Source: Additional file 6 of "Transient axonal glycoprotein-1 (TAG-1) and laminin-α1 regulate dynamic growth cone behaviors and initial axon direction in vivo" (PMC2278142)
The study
The authors film the first axons to extend in the midbrain of living zebrafish embryos, those of the nucleus of the medial longitudinal fascicle (nucMLF), and test what the cell adhesion molecule TAG-1 and the extracellular matrix protein laminin-α1 do in their growth cone behaviour and pathfinding.

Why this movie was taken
It is one of the movies of bashful (bal) mutants, which carry a mutation in laminin-α1, to be compared with uninjected and TAG-1 morpholino embryos. The Tg(pitx2c:gfp) transgene labels nucMLF neurons, cell bodies and axons, with GFP (shown in greyscale). Single panel, ventral view, anterior to the left, ventral midline up; the hindbrain is therefore towards the right. The yolk was removed and the embryo imaged by epifluorescence with a 60× objective at about 29°C. The excerpt begins at 17.5 hours post fertilization; one image per minute, played at ten images per second (images appear repeated in the file). No clock or scale bar.

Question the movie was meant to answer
How do nucMLF growth cones in a bal embryo behave when they meet other MLF axons, and over what time?

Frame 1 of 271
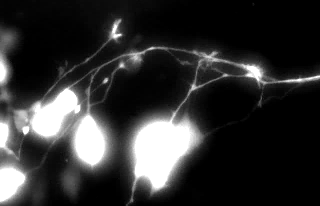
The nucMLF neurons of the ventral midbrain are pioneering the medial longitudinal fascicle (MLF), one of the brain's first tracts. Each soma sends out an axon that normally grows toward the ventral midline, turns posteriorly and runs to the hindbrain and spinal cord. The growth cone at its tip tests its surroundings with actin-based filopodia and lamellipodia, and can use both matrix and earlier axons as substrate. Adhesion molecules such as TAG-1 help axons hold together, while laminin-α1 contributes to the basement membrane around the neural tube. With laminin-α1 mutated here, the question is what growth cones do on meeting another MLF axon: follow it, cross it, stall or retreat.

At 17.5 hpf the tract is already founded: pitx2c:gfp axons from several somata converge on a shared bundle leading toward the hindbrain. The bundle is loose, with side branches, loops and a bright swelling where processes join, probably a growth cone or branch point. One anterior neuron's axon runs separately, nearer the midline, and ends in a forked growth cone not touching the bundle. Another process leaves the large soma cluster laterally, away from the midline. Whether this disorder reflects the mutation cannot be judged from one frame.

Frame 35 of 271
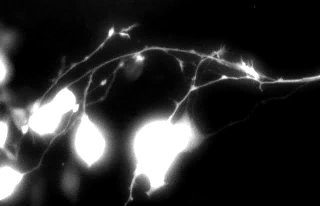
The separate anterior neuron is steering its axon posteriorly by choosing between two limbs of its growth cone. The midline-directed limb persists at first, then shrinks away, while the short posterior limb lengthens and forks, leaving a bright swelling at the bend. Probably actin protrusion and microtubules are stabilised in one limb and lost from the other. The tip is now heading roughly along the bundle without visibly touching it, so the turn need not depend on direct axon contact, although fine filopodia could go undetected.

In the bundle, the bright swelling sprouts filopodia toward the midline but makes no net progress, which suits a stalled growth cone or an active branch point. The fine link from it to the lateral thin axon has withdrawn to a stub, whereas that axon still runs toward the tract farther posteriorly. So this contact was reversible. Without the control movies, neither behaviour can be attributed to loss of laminin-α1.

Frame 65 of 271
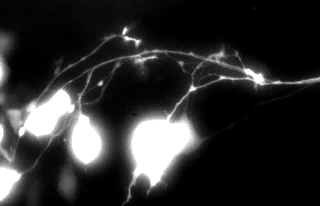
The separate anterior axon has consolidated its turn: over about 10 minutes the swelling at the bend thins into smooth shaft while its growth cone first gathers into a compact knob, then forks again farther along. One limb still probes the midline and the other points posteriorly and toward the bundle, without visible contact. Pausing, collapsing to a knob and re-forking probably reflects cycles of actin protrusion, with microtubules filling the retained limb.

A second growth cone gives the more direct view of an encounter. The small bright tip against the bundle's lateral side, compact at first, elongates posteriorly beside the older axons. This suggests that it is using them as a substrate, so axon-guided growth is probably still possible in this mutant, although overlap in depth could mimic contact.

Farther posteriorly, two other processes find each other. A branch from the large soma cluster has its growth cone just beyond the bundle, on the midline side. The bright swelling throws out one long, thin process that bends toward it, shortens and meets its tip by the end of the interval. The swelling itself barely advances, so this is probably filopodial contact between neighbours rather than growth.

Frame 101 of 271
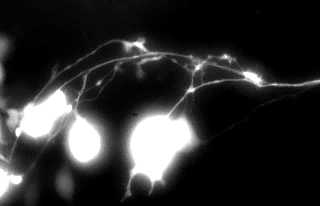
The separate anterior neuron has now reached the bundle, the most direct test yet of the movie's question. Its growth cone first loses the midline-directed limb, then spreads and sends a thin process across the gap, touching the bundle about two-thirds of the way through these 12 minutes. That contact is still held, and its link has thickened, while the broad growth cone body stays on the midline side rather than running along the tract. Adhesion is probably holding the process while the growth cone decides, though overlap in depth could mimic touch.

The growth cone on the bundle's lateral side has advanced little and now has a limb pointing away from the bundle, weakening my suggestion of steady axon-guided growth. The branch that crosses the bundle from the large soma cluster develops a bright varicosity at the crossing, while its growth cone still probes on the midline side. Its contact with the posterior swelling firms into a thin, almost continuous strand, so one growth cone now keeps its hold on a neighbour while it explores.

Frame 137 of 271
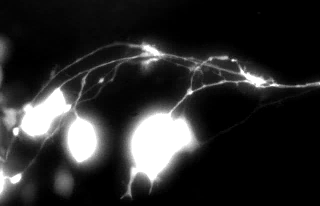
The separate anterior neuron engages the bundle haltingly. Its growth cone broadens its contact, thins back, sends short filopodia toward the midline and posteriorly, and by late in the interval has largely lifted off. It then lies against the bundle again as a bright wedge, roughly 0.4 of a soma width farther posterior than 12 minutes before. This weakens my idea of one steadily held contact: the growth cone lets go and is recaptured, yet it gains ground along the bundle while doing so. The growth cone on the lateral side loses its outward limb and grows another without clear net advance.

The branch from the large soma cluster keeps its contact with the posterior swelling and stretches along it. Its knobbed tip draws out over the existing strand into a beaded process, while the swelling thickens its own end of the strand. The varicosity at the crossing fades, and the swelling elongates along the tract, suggesting that it may be a growth cone resuming advance. So crossing the bundle does not prevent contact and posterior extension in this mutant, though apparent joining could be overlap in depth.

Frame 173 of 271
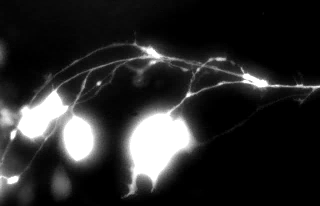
The separate anterior neuron keeps partly detaching from the bundle and re-engaging it without gaining ground. Its growth cone reaches toward the midline, lifts until only a short link holds it, and settles back. Most of its GFP then gathers for a few minutes at the bend behind, where a filopodium points to the midline, while a dimmer forward part stays on the bundle. By the end it is again a wedge against the bundle, leaving a single filopodium at the bend. Adhesion is probably repeatedly overcome by protrusion elsewhere, either because attachment is weak or because signals nearer the midline compete.

The growth cone on the lateral side extends a long limb away from the tract, blurred because it lies at another depth. Its axon then bows off the bundle there while a bright spot stays attached, so it leaves its neighbours only partly.

The posterior swelling becomes more compact with scarcely any advance, weakening my suggestion that it was resuming growth. Its strand to the crossing branch thins almost to a gap, then shows again as a row of beads, so that contact is strained but not clearly lost. Beyond it, the tract sprouts new filopodia and a small forked process toward the thin lateral axon, so even the established shaft remains exploratory.

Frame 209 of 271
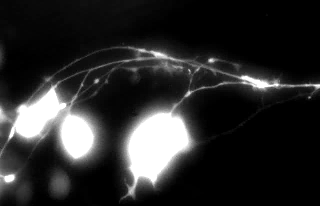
The separate anterior neuron now aligns with the bundle more closely than at any earlier encounter. Its growth cone first flattens along the older axons while throwing a filopodium toward the midline, then withdraws it. The bend is smoothed into a gentle curve, and the wedge becomes a slender streak lying along the tract. Probably protrusion is now favoured along the axon surface, so following may be starting, although a tip hidden within the bundle could not be resolved.

The lateral growth cone's outward limb shrinks to a blurred stub, and a ruffled, filopodia-bearing process spreads posteriorly beside the bundle, slightly apart from it. It thus regains the tract's direction without fully fasciculating. The two growth cones overlap here, so part of this process could belong to the anterior neuron.

The crossing branch loses its hold: the beaded strand to the posterior swelling, which had lasted about three quarters of an hour with faint spells, breaks. Its knob slips back anteriorly, leaving a faint tip, so even a long contact is reversible. The swelling stays almost in place, but a fine process bridges to the thin lateral axon.

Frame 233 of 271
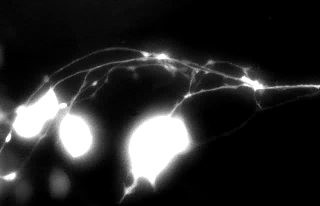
The separate anterior neuron fails to turn its alignment into following: the growth cone streak breaks into two bright masses, one where its axon meets the older axons and one slightly farther along. The anterior mass swells into a wedge linking the two axons, then shrinks as the posterior one brightens, with brief filopodia toward the midline. GFP-filled cytoplasm is probably shifting within a growth cone that stays attached, with no visible net advance. My suggestion that following was starting was premature.

The lateral growth cone spreads a broad, lamella-like fan, then narrows and sends a faint process posteriorly that reaches, or overlaps, the crossing branch. That branch keeps its knob in place but extends its thin tip again toward the posterior swelling, which raises a midline-side point to meet it; their contact is thus apparently renewed.

The swelling's bridge to the thin lateral axon strengthens and ends in a small forked foot, while its posterior filopodia disappear. Contacts here form readily and recur, yet still produce little forward growth.

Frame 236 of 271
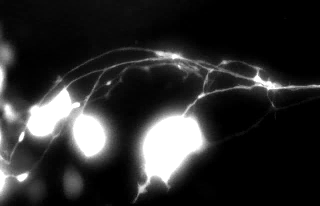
The network of nucMLF axons barely changes over this single minute. Somata and axons move together because the field was re-centred, which brings more anterior labelled cells into view and should not be read as migration or growth.

Relative to its neighbours, the separate anterior neuron's growth cone stays at the same place on the older axons. Its two bright masses are rejoined by a continuous streak, which supports GFP-filled cytoplasm shifting within one attached growth cone rather than a tip advancing along the tract.

The renewed contact farther posteriorly looks firmer: the swelling's midline-side point is brighter and a clear link joins it to the crossing branch's thin tip. Adhesion is probably holding the two while membrane and cytoplasm fill the link, although the re-centred image is also slightly sharper and overlap in depth remains possible. The lateral growth cone's fan now shows separate fine processes without clear net advance, and the bridge to the thin lateral axon persists.

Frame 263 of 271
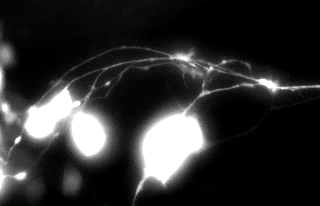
The separate anterior neuron now makes its clearest advance along the bundle. Material shifts between its two masses for a while, then gathers at the posterior one, leaving thin shaft behind. Over about 9 minutes the growth cone moves roughly 0.4 of a soma width along the older axons, its fastest stretch since contact. It still sends new filopodia toward the midline, so it follows its neighbours without giving up exploration.

The posterior swelling withdraws its side processes. Its midline-side point shortens first, but the crossing branch's hooked tip keeps a thin strand to the tract at the swelling's anterior edge, faint late in the interval though not clearly broken. My reading that this contact was becoming firmer did not hold. The bridge to the thin lateral axon shrinks and then fades to almost nothing. The swelling rounds up without clear advance, probably because actin-rich side processes lose adhesion and are reeled in.

The lateral growth cone spreads a broad lamella with a filopodium pointing away from the tract, then contracts that filopodium. Its front lies close to the crossing branch and gains little.

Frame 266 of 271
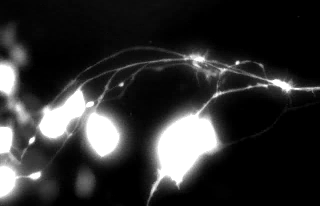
The nucMLF axon network keeps its layout over this single minute. Somata and axons shift together because the field was re-centred again, which brings more anterior labelled cells into view; this is not migration.

The crossing branch keeps its hooked tip over the gap, and the thin strand from it to the older axons just anterior to the swelling is now easier to see. The strand was already faintly present, so the crossing branch has probably held this contact rather than made a new one. Its knob stays in place, so the link is a fine process, not an advancing growth cone.

The separate anterior neuron's growth cone holds its position on the bundle and bears several short filopodia, some still toward the midline. The posterior swelling also bristles with fine filopodia without visible advance. The image is slightly sharper after re-centring, which may make these look more numerous. Attachment and exploration thus continue side by side.

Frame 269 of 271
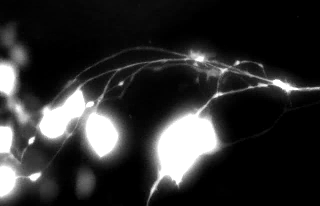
The growth cones on the bundle remodel their edges within one minute while their axons stay put. The separate anterior neuron's growth cone replaces most of its spiky filopodia with a broader, veil-like lamella facing the midline. Its bright core still rests on the older axons in the same place, so it remains attached while its free edge keeps exploring. Branched actin has probably filled in between filopodia.

The lateral growth cone spreads as a compact sheet beside the bundle, its front against the crossing branch. Its outward filopodium has faded to an isolated-looking spot, probably still joined by a strand too thin or too far out of focus to see.

The posterior swelling loses most of its bristles and looks smoother, without advancing. The rest of the image is equally sharp, so most of this is probably real and filopodia here come and go within a minute. The crossing branch's thin strand still reaches, or overlaps, the older axons, so that contact is still held.

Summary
NucMLF neurons build the MLF by sending axons from scattered midbrain somata into a shared tract toward the hindbrain. Their growth cones test the midline side, older axons and other substrates with filopodia and lamellipodia. The file holds 90 different images, each shown for three frames, so it covers about 89 minutes from 17.5 hpf and three frames are one minute.

At frame 1 the tract already existed, and a separate anterior neuron bore a forked growth cone off it. By frame 65 this axon had turned posteriorly without visible contact. It touched the bundle at about frame 87, roughly 29 minutes in. It then partly detached and re-engaged (101–173), aligned (209), paused (209–233) and moved on along the tract (236–263). The lateral growth cone moved posteriorly beside the bundle in bouts, mostly between 173 and 209, and ended against the crossing branch. The crossing branch and the posterior swelling joined by a fine strand at about 59, which broke at about 197. They touched again by 233, and the branch then kept a thin strand to the tract. The swelling itself hardly advanced.

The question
In this bal embryo, growth cones that meet MLF axons do attach to them and move posteriorly along them, but in bouts. The separate anterior neuron shows this best. From contact to the end, about an hour, its growth cone gained a little over one soma width. It made most of this in two stretches (101–137 and 236–263) and stood still between 137 and 173 and between 209 and 233. It partly let go and probed toward the midline, but never left the bundle for good. Fine contacts are also reversible: the strand between crossing branch and swelling lasted about 46 minutes, with faint spells.

Stop-and-go probing alone is not a mutant trait. A control movie of this study is described as showing a growth cone that leaves the nucMLF zone, collapses, retracts and then fasciculates on a neighbour. Another growth cone in that movie advances along the tract more steadily; without a shared scale bar I cannot say how much faster. So this movie shows that following is possible without normal laminin-α1, but one embryo cannot show whether it is slowed. Overlap in depth can mimic contact.

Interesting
1. The posterior swelling stays at nearly the same place and repeatedly bridges to the same two neighbours: the thin lateral axon (1, 209–236) and the crossing branch (59–197, 233 onward). It could be a paused growth cone or a branch point at an adhesive site. I am confident about the recurrence, not the identity. Mosaic single-neuron labelling with an actin reporter would distinguish them.

2. The axon bundle from the large soma cluster divides near its base into two limbs: one enters the tract posteriorly, the other crosses it and loops back toward it. This could be one branching axon or separate axons parting. I am sure of the layout, unsure of its origin. Multicolour labelling with confocal stacks would resolve it.

3. The large cluster also sends processes laterally, away from the midline. The longer one is present from frame 1 and forks and probes (101–236) with its tip near the same place, then becomes straighter and runs out of the field by 254. They could be misrouted axons or transient neurites. I am sure that they probe, but the frame edge hides how far they grow. A wider field, longer imaging and wild-type siblings would test this.

